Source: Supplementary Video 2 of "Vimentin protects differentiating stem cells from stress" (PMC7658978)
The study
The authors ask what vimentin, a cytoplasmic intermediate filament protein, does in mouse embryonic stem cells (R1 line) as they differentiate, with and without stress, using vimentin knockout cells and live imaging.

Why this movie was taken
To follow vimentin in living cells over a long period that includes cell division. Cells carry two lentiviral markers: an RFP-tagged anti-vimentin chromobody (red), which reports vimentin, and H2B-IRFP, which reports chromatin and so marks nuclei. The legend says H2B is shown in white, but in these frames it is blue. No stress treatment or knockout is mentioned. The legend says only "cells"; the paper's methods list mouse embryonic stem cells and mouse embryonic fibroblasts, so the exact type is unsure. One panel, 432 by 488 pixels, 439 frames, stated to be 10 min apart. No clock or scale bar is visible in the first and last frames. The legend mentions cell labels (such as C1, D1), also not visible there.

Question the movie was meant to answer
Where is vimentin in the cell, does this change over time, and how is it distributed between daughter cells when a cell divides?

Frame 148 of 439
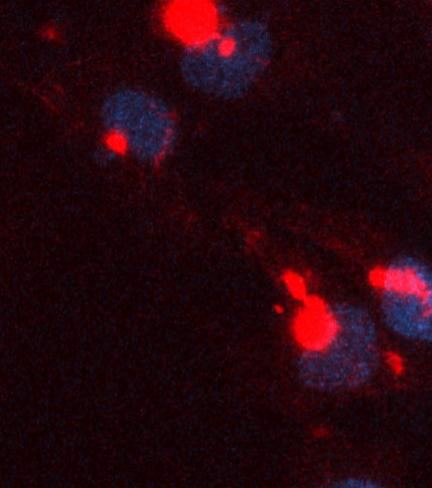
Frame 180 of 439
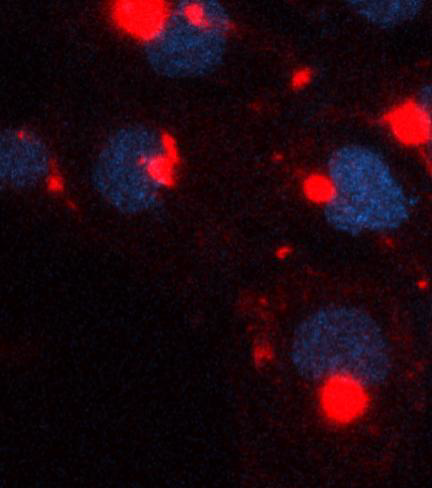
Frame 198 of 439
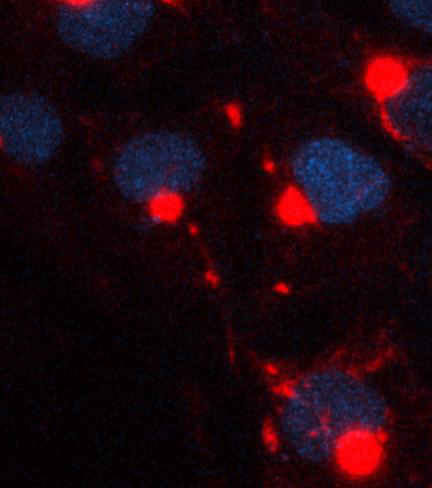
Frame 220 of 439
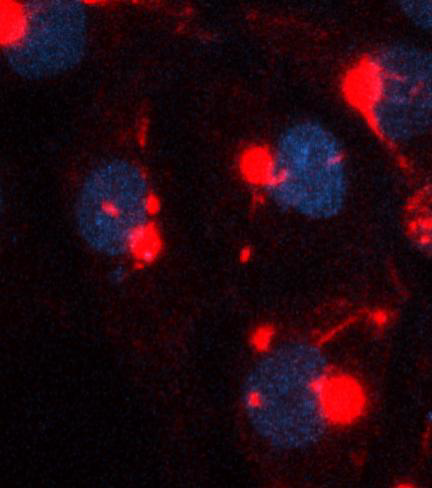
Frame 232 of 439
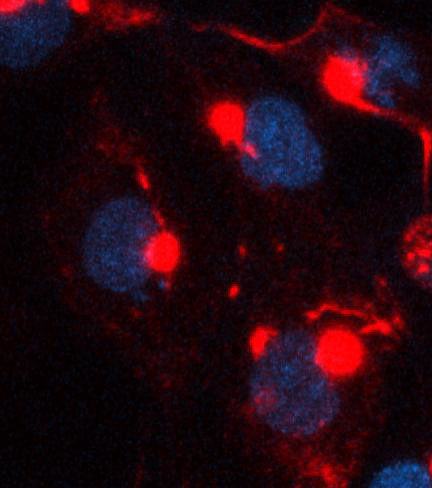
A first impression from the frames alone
One vimentin body stays whole through two successive divisions about 23 hours apart. Frames show the dense body going to one daughter at about frame 126, staying the dominant round mass beside the nucleus, and again going to one cell at about frames 262-263. Unequal inheritance of aggresome-type deposits is known in other cells. What deserves a second look is that the same structure persists through a full cycle and two mitoses while adding material, so one cell line could retain the oldest vimentin. Whether the core is really old protein, or carries damaged protein, is inference, because the label cannot separate old from new.

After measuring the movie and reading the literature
Vimentin lump stays whole through two cell divisions
In one family of cells, a bright lump carrying a vimentin marker did not break up in any of five tracked divisions, and two of the three lumps were followed through two divisions about a day apart, each time going to one daughter.

The decisive tests of protein age and of probe artefact cannot be run on these files. What can be judged is whether a structure lasts.

It does, within one cell family. The first reader said one vimentin mass stays whole through two divisions about 23 h apart. After two failed trackers, a third found the body in all 439 frames, with overlays checked. At the first mitosis it sits outside the chromosomes and goes to one daughter (f122-126). It stays by that nucleus and at f256-263 goes again to one cell. Its radius dips about 4% and 3%. About 90% of local red signal goes with it, a rough figure because of saturation.

The body-poor daughter builds its own body over many hours; this passes divisions at f251 and about f410. Its light daughter builds a third, which passes one. So 5 of 5 tracked divisions kept the body and 2 of 2 bodies followed through two divisions survived both. The body centre never fell below 238 of 255 in any mitotic window, while the same measure found no or only small bodies in light daughters.

Some measurements go the other way. The second body lost about 10% of its radius and was crescent-shaped and meshy for hours. Filament bundles fused to the first, so its content changes. In Video 10 the body stayed one piece but shrank by a third in radius at mitosis before recovering, and both nuclei later share an outline. Growth holds at thresholds 100-200, not at 250.

The interpretation is partly supported: a lasting structure is seen; old or damaged protein is untested. The probe is the main worry. Nearly every cell here has a giant body, unlike Video 1 with the same labels or the roughly 10% of unstressed cells counted in Fig 2a, and chromobodies can aggregate at high expression. Two knockout movies lack such bodies, but expression is unmatched.

The source legend already describes repeated unequal inheritance in this lineage, and Fig 2 plots single divisions. Supplementary Fig 1 and Fig 3 add nothing on persistence. The nearest paper opened, PMC1750924, shows vimentin-caged aggresomes going to one daughter. What remains is modest: the body need not collapse afresh before each division. Photoconversion at low probe expression would decide the rest.

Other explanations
1) Dissolves and re-forms at mitosis. Against: centre never below 238, 5 of 5 windows. A cycle completed within 10 min is not excluded. About 4%.
2) Tracking swap. Against: no gaps, overlays checked, body beside the same nucleus. About 2% for C1, 5% for D1.
3) Probe-driven body (chromobody aggregation, or overexpression collapsing vimentin). For: nearly every cell here has a giant body with no stated stress, while Fig 2a counts cages in roughly 10% of unstressed cells; Video 1, same labels, shows filaments; PMC6640688 (opened) reports aggregation at high chromobody expression, for a lamin chromobody; this study drives chromobodies lentivirally. Against: no large red body in 2 of 2 knockout movies, with unmatched expression and gain; filaments join the body. About 35% that the probe contributes substantially.
4) Lasting shape, exchanging molecules: not distinguishable; about 55% that exchange is substantial.
5) Growth as display gain or bleaching. Against: thresholds 100-200 agree and bodies in the same frames grow at different rates. For: threshold 250 does not show it. About 10%.

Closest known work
PMC1750924 (opened, passages): nearest paper. PolyQ aggresomes with vimentin cages pass mitosis by time-lapse and go to one daughter, which keeps accumulating. Left as new: the vimentin marker itself followed live, and one body followed through two divisions (2 bodies, one family); no such track in the passages read.
PMC7658978 (source, opened, passages): same movie; repeated unequal inheritance stated, persistence of one body not. Its ref 26, on asymmetric vimentin partitioning in immortal lines, was searched for and not found, so it was not read and may narrow the novelty.
PMC6640688 (opened, passages): chromobody aggregation at high expression; a caution on the probe.
PMC4635334 (abstract only): yeast mothers keep one deposit over the remaining lifespan; same principle, other organism.
PMC6744490 (abstract only): vimentin moves to the mitotic cortex in several cell types; differs.
PMC4544033 (abstract only): introduces vimentin chromobodies.

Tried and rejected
Two trackers failed and were replaced. Integrated intensity not used for growth because of saturation. 'Size tracks lineage age' dropped: C1 growth nearly stops after its second division and threshold 250 shows no growth. 'Radius dip 2-4%' kept only for the C1 body: D1 dips about 10%, the third body about 7% (19.1 to 17.8), and Video 10 about a third. Video 10 rejected as a clean replicate: one piece throughout, but shrinks, and both nuclei lie in one apparent outline by f98-116. Top-edge division f338-346 not scored. Knockout movies are weak probe controls: expression and gain unmatched.

